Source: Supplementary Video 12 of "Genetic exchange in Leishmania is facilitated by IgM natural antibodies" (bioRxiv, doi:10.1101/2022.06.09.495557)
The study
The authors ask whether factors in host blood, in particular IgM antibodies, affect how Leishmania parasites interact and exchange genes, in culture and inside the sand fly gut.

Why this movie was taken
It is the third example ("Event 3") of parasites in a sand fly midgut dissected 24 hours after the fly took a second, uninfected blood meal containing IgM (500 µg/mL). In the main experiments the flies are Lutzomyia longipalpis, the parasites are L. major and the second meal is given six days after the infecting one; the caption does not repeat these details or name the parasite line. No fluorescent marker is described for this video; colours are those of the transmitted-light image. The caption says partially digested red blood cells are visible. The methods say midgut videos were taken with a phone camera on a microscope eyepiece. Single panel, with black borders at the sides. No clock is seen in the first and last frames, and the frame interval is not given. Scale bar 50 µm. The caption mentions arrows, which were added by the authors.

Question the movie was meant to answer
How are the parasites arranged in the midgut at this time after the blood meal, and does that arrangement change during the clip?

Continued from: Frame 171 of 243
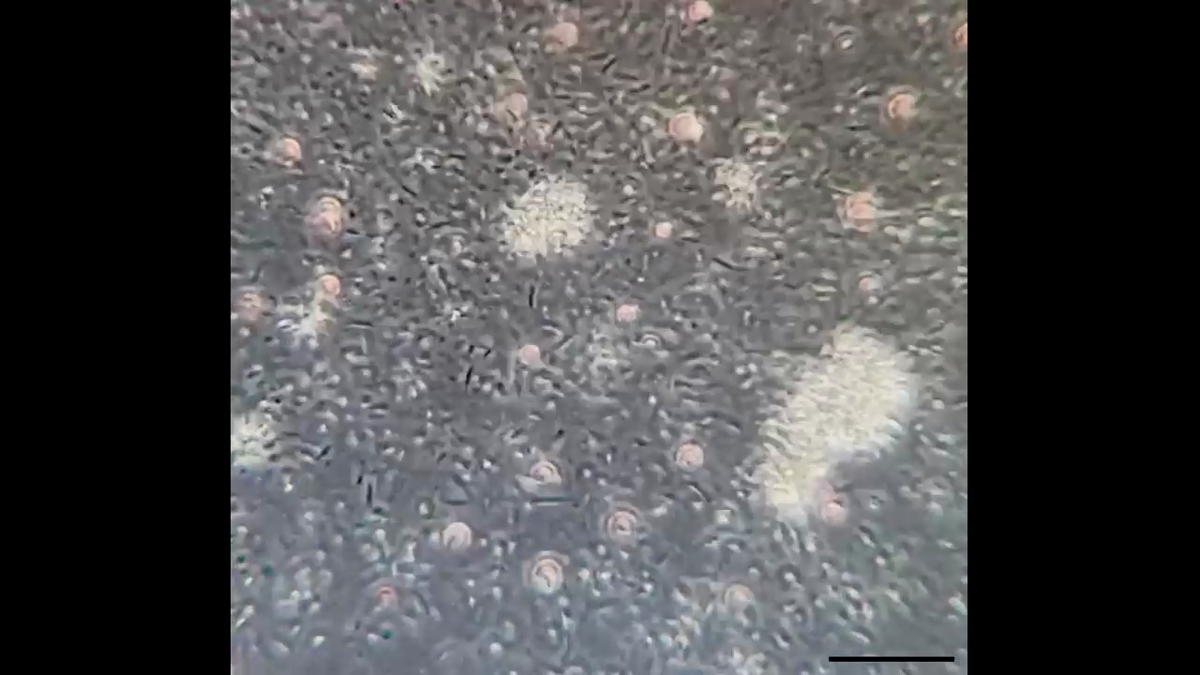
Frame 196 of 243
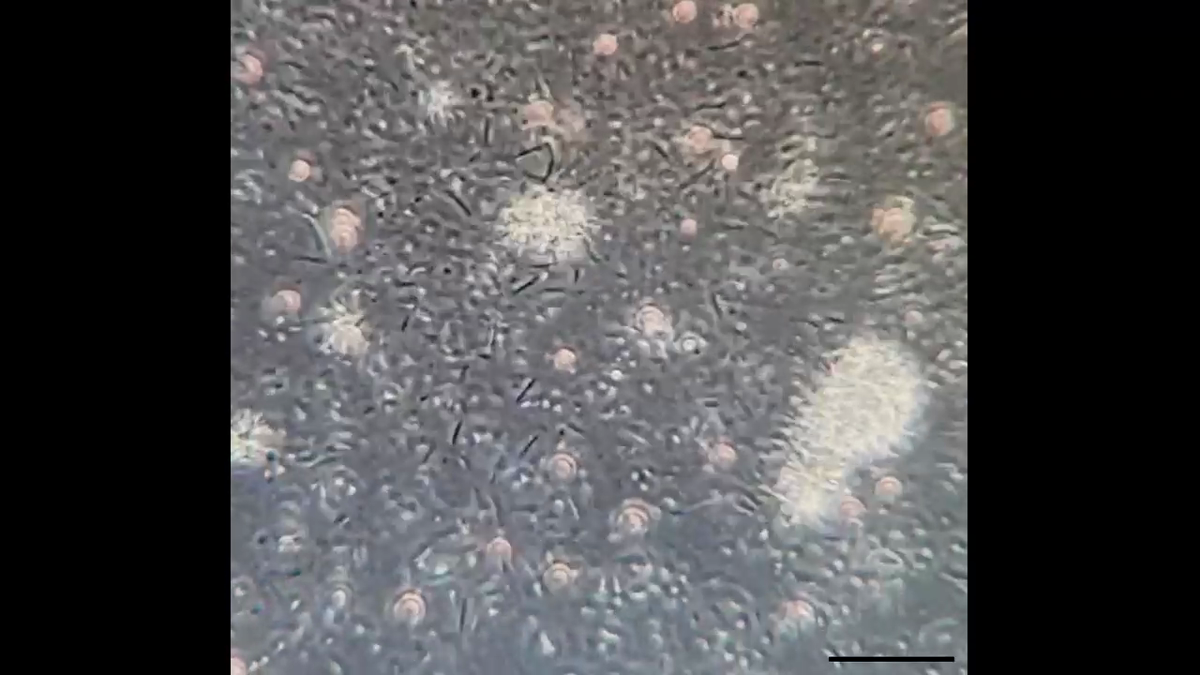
The largest merged clump holds together through a further stretch of flow, but still does not round up. It remains about 80 µm long with its notch open, so its parasites keep their contacts without the compaction seen in the first pair. A second red cell emerges at the notch and follows the earlier one outward, again showing that red cells can pass beneath or beside the mass without staying bound.

A small, loose clump now offers a possible exception. A red cell slides onto it, then fades into a pinkish centre surrounded by radiating parasites. They may be attaching to the cell, but overlap is as likely, and separation would settle it.

Small clumps and many red cells drift about 15–23 µm, the largest clump about 8 µm, and the second merged pair hardly at all. The big clumps probably lie in slower fluid, perhaps near a surface. Such speed differences could bring aggregates together, although no new joining occurs here.

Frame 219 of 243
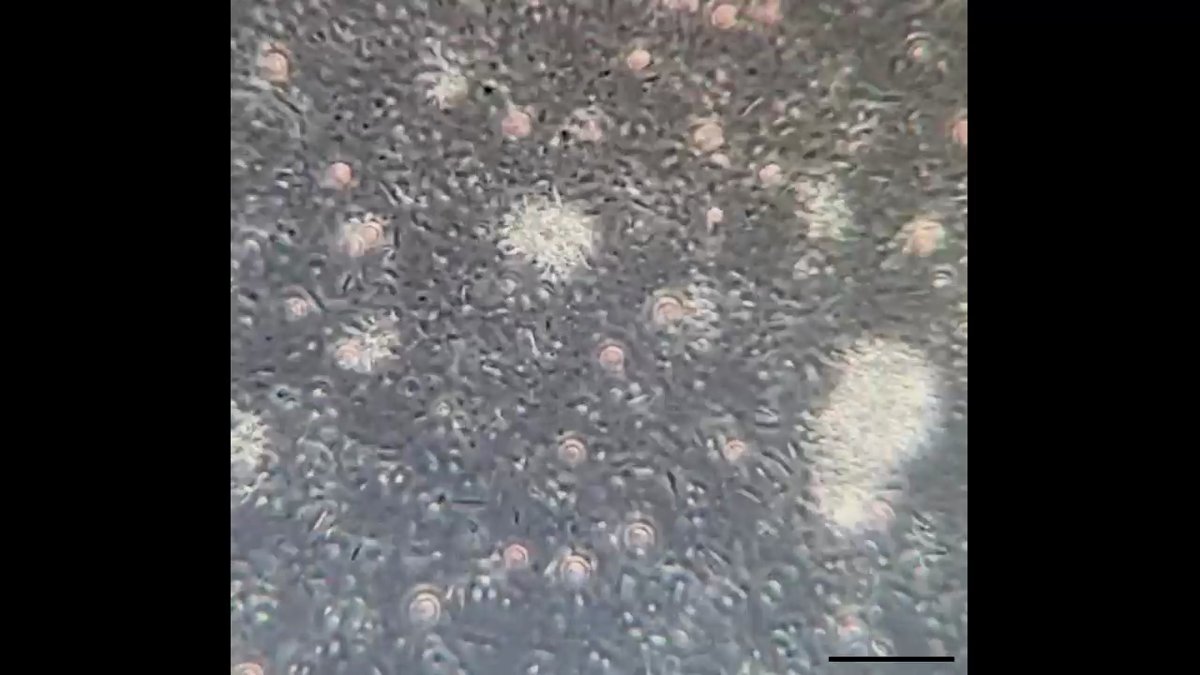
The largest merged clump turns as one body and its seam smooths, but it does not round up. Its lower end swings about 15 µm while the upper end moves only a few, its length stays just over 80 µm, and the notch becomes shallow. The old seam does not reopen, so the parasites' contacts withstand uneven flow. The filling notch could mean that parasites on either side are gaining contacts, or that the turned mass now shows a straighter edge. The two red cells that had slipped out of the notch end up back against the mass, overlapped and fading, which also obscures that edge. Red cells can therefore leave and meet the same clump again, so staying near it does not require binding.

The possible red cell attachment in the small loose clump weakens: the red cell passes right across, from one side through the centre to a distinct outline at the opposite flank. The parasites were therefore probably not gathered around it, although the two still overlap.

The second merged pair remains a single mass about 36 µm across, with a spiky fringe. Red cells drift about 5–20 µm, mostly the same way, yet bring no new clumps together.

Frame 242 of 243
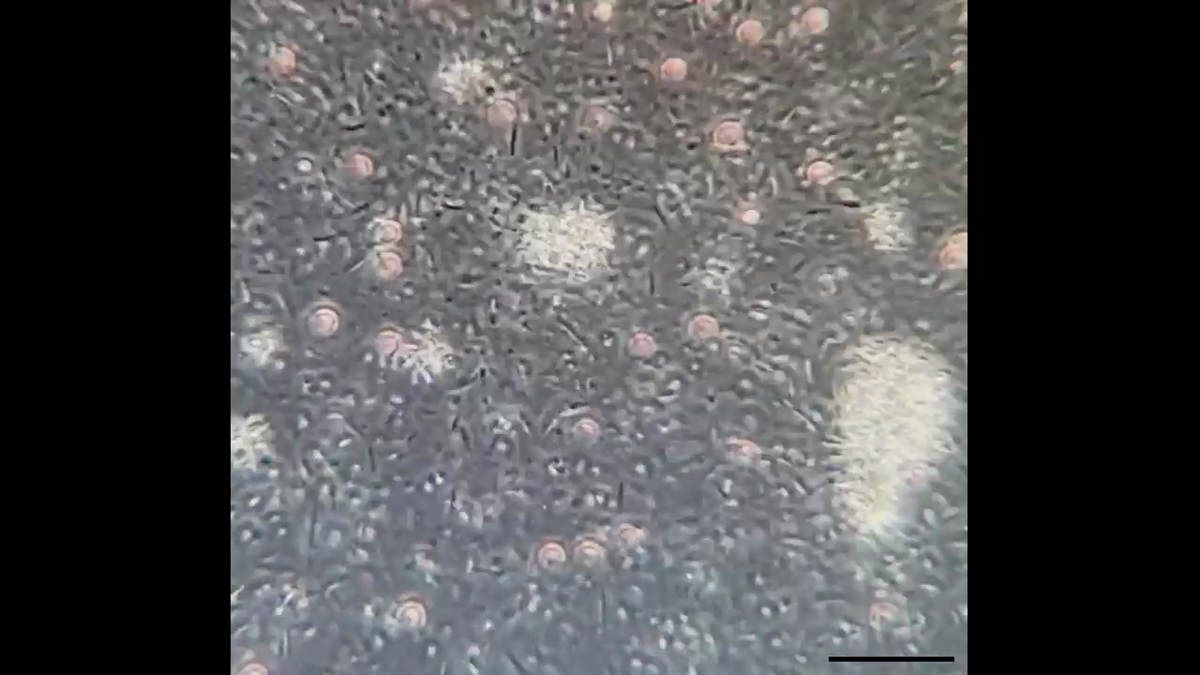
By the clip's end, the parasite clumps have joined and held, but the largest merged mass has not rounded up. It is still just over 80 µm long, tapered like a teardrop, and its notch has nearly smoothed out as the mass turns further upright. The seam probably filled as neighbouring parasites gained contacts; turning could also hide it. The second merged pair stays a single mass.

A test of red cell binding comes from the small loose clump between these two masses: the red cell at its flank slides beneath it and comes clear, leaving their centres about 20 µm apart. That favours overlap over attachment. The clump looks fainter, from defocus or loosening. The other small clump and the red cell that crossed it also move slightly apart, though they are still close, and a red cell still lies at the largest mass's notch, so brief or weak contacts with red cells cannot be excluded.

Three red cells are swept into a closer row, so uneven flow alone can bring objects together. Staying together appears to need parasite adhesion. Whether IgM supplies it, or genes are exchanged, this clip cannot show.

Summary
Leishmania promastigotes in this midgut live in two states: free cells, whose pattern reshuffles within a few frames in a way that fits swimming, and cohesive clumps with spiky fringes. Uneven fluid drift, shown by red blood cells moving by different amounts, probably brings clumps together; adhesion between parasites probably keeps them together. The frame interval is unknown and about every sixth frame repeats the one before, so times are frame numbers and only a rough clock.

In frame 1 the clumps are already formed. By frame 41 two clumps below the main one have become a single compact mass, which persists at frame 56. A second pair meets around frame 75, stays side by side until about 101 and forms one oval by 109. By about frame 136 the main clump and the first merged clump are bridged, and by 148 they are one mass about 90 µm long; it is just over 80 µm long at 171 and still so at 242, a teardrop with its notch nearly filled. No merged clump visibly separates here. IgM bridges could supply the adhesion, but so could the parasites' own stickiness.

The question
The movie answers partly. The arrangement is clear: dense single promastigotes surround compact clumps, with looser small clusters and scattered red cells among them (frame 1). It also changes: clumps drift, turn and apparently merge three times (by frames 41, 109 and 148), leaving fewer, larger masses among those followed (frames 171 and 242). Each new mass covers about 95–101% of its two parents' combined area, so the clumps joined side by side with little overlap in depth. Such contacts need not be permanent: in the study's second example at 24 hours, a clump linked to a larger mass by a narrow neck later stood clear of it. The clip does not show how clumps first formed, and clumps cross the field's edges, so total numbers are uncertain. It has no fly without IgM for comparison. A culture clip without added IgM shows sparse single parasites, but at 30 minutes and outside the fly. The movie therefore cannot show that IgM causes clumping, nor gene exchange.

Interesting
First, joining and rounding up appear separable. The first pair went from about 55 to 42 µm long with little loss of area, so its parasites mainly rearranged. The largest mass shortened from about 90 to just over 80 µm soon after joining and then stayed elongated while its notch filled. Rounding may depend on clump size or on how fast parasites exchange contacts. Confidence is moderate, because turning changes the outline. Timed three-dimensional imaging of labelled parasites could test this.

Second, cohesion seems stronger among parasites than with red cells. One red cell crossed a small loose clump from side to side, and another came clear of its clump by frame 242. Yet two red cells probably stayed beside or over the largest mass for much of its history, slipping along it, leaving and meeting it again, so weak contact is possible. Confidence is moderate that red cells are not firmly bound and low for the cause. Mixing parasites and red cells with IgM, control antibody or no antibody would help.

Third, the second pair joined abruptly. Its centres stayed about 30 µm apart from frame 75 to 101, then closed to about 17 µm in roughly five frames, with both clumps moving inward. Fringes may need to interlock before adhesion or beating flagella draw the cores together, or flow may have pressed them from both sides. Confidence is moderate for the timing and low for the cause, from one pair. Holding clumps together for set times, with live or immobilised parasites, then pulling them apart could distinguish these.

